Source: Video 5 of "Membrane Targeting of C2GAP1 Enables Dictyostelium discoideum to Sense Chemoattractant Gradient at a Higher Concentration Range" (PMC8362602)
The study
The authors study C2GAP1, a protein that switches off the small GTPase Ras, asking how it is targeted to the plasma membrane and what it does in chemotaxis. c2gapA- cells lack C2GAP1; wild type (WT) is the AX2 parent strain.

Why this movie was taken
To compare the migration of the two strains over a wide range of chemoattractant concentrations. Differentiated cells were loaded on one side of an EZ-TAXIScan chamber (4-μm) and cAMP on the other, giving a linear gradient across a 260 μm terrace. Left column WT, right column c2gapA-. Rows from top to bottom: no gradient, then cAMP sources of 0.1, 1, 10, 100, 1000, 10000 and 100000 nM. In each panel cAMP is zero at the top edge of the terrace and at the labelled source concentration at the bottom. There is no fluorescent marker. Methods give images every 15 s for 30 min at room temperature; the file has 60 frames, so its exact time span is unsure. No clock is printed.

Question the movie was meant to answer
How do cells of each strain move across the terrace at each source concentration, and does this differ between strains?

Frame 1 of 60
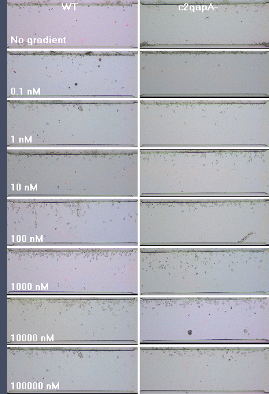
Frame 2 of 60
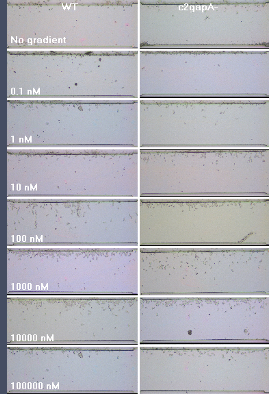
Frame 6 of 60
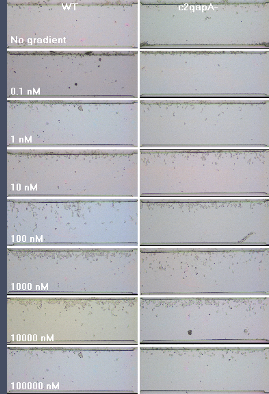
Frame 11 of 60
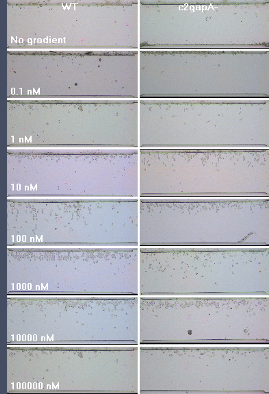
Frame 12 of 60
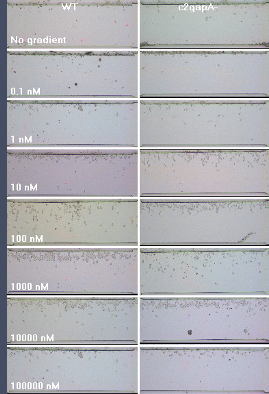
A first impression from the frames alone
One WT recording appears under two source labels, offset by 14 frames. Seen in frames: the WT 10 nM fringe at frame 20 has the same depth, clusters and gaps as the 1000 nM fringe at frame 6. The match holds for 34 against 20 and 60 against 46, and fixed objects near the source edge also sit in the same places. Independent populations should not reproduce each other cell by cell. Inference: at least one label is wrong, so WT behaviour cannot be read separately at 10 and 1000 nM, and the equal speeds of the two bands are trivial. The offset also shows that panels do not share a common time zero, which undermines strain comparisons based on depth.

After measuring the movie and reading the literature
Same wild-type recordings shown under different dose labels
Two pairs of wild-type panels in this movie (10 and 1000 nM, and 1 and 100000 nM) each show one and the same recording, so the movie cannot tell us how normal cells differ between those doses.

What cannot be tested comes first: the raw files are not available, so which dose labels are right, and how the error arose, stay unknown. No other movie of this assay exists in the paper.

Starving Dictyostelium crawl up cAMP gradients, and this movie is meant to show how wild-type cells and cells lacking the Ras brake C2GAP1 cope across doses. Every row should be a separate experiment.

For wild type, 2 of 120 panel pairs are not. The first reader saw the advancing band in the 10 nM row repeat the 1000 nM row 14 frames later. With fixed background removed and all lags and shifts searched, this pair correlates at 0.73 at that delay, against a typical 0.05 and a best non-duplicate of 0.10. The match lies at 14 frames in 37 of 46 overlapping frames and at 13 in the other 9. The camera's colour flicker, an independent fingerprint, correlates at 0.999 at a delay of 14 and picks that exact frame in 43 of 46.

The same scan found a pair the reader missed: wild type at 1 and 100000 nM match with no delay in 60 of 60 frames, with the same lump and lone crawlers. Flicker correlates at 0.9999, though it picks the exact frame in only 42 of 60 because many frames have nearly equal colour. Correlations are near 0.7 rather than 1, and a few small dots differ between copies; different resampling is my untested explanation. No duplicated mutant panel was found, nor mirrored copies.

One recording has one source concentration, so at least one label in each pair is wrong. The reader's claim about a shared time zero is shown for one pair only, and the paper compares speed, directionality, path and shape rather than depth.

The passages read do not mention reuse. In Figure 4A, 13 of 20 wild-type tracks at 1 nM coincide, after horizontal compression, with tracks at 100 µM; permuted data give at most 6. I read these coordinates by eye and unblinded, and 7 of 20 do not match. For 10 nM and 1 µM the figure test is inconclusive, with 2 matches when depth is required. Figure 4B plots different values within each pair, which I cannot explain.

The consequence is limited to these rows: the movie cannot separate wild type at 1 nM from 100 µM, or 10 nM from 1 µM. The nearest papers opened, PMC13163001 and PMC9630474, show no note of this in the passages read, and no correction was found. Biologically it is an artefact, not a discovery.

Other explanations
(1) Independent populations that look alike: excluded by the time-locked cell match and flicker; <0.001.
(2) Shared optics or camera pattern: excluded, since the match survives background removal and 118 other pairs lack it; <0.001.
(3) Channels filmed together with shared flicker: would not give the same cells; <0.001.
(4) Duplication only in the movie, with correct separate files behind Fig. 4: for 1 nM/100 µM argued against by shared tracks in Fig. 4A (13 of 20 one-to-one, null maximum 5-6), so about 0.05. For 10 nM/1 µM it stays open: only 2 tracks match when depth is required and 8 when it is not (null maximum 7); about even odds. Fig. 4B's different bars for each pair speak for this rival or for different cells, windows or scales; not tested.

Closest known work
Nearest opened: PMC8362602 (the source): same panels, duplication not mentioned in what I read. PMC13163001 (opened at keyword passages): same lab topic, c2gapA- vs WT, with its own migration video at 10 µM, 100 nM and 1 nM, not available here; no reuse note seen. PMC9630474 (opened at keyword passages): review of Ras inhibitors and concentration range; no reuse note seen. PMC12505991 (abstract only, not opened): image duplication as a general, recognised publishing problem. Left as new: the specific two duplicated WT pairs in Video 5 and the shared 1 nM/100 µM tracks in Fig. 4A. Searches for a correction found none, but the index is partial and PubPeer itself was not searchable. Xu et al. 2017 was not found.

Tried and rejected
Checks (failed import) and 21 (no output) were rerun as checks. Mirror/rotation duplicates: none. Flicker matching of other pairs: next best 0.465. Fig. 4A 10 nM vs 1 µM: inconclusive. Movie-to-figure mapping uses only 3-4 lone tracks, so I do not lean on it. Band speed (0.28-0.34 px/frame in both panels) cannot say which label is right.

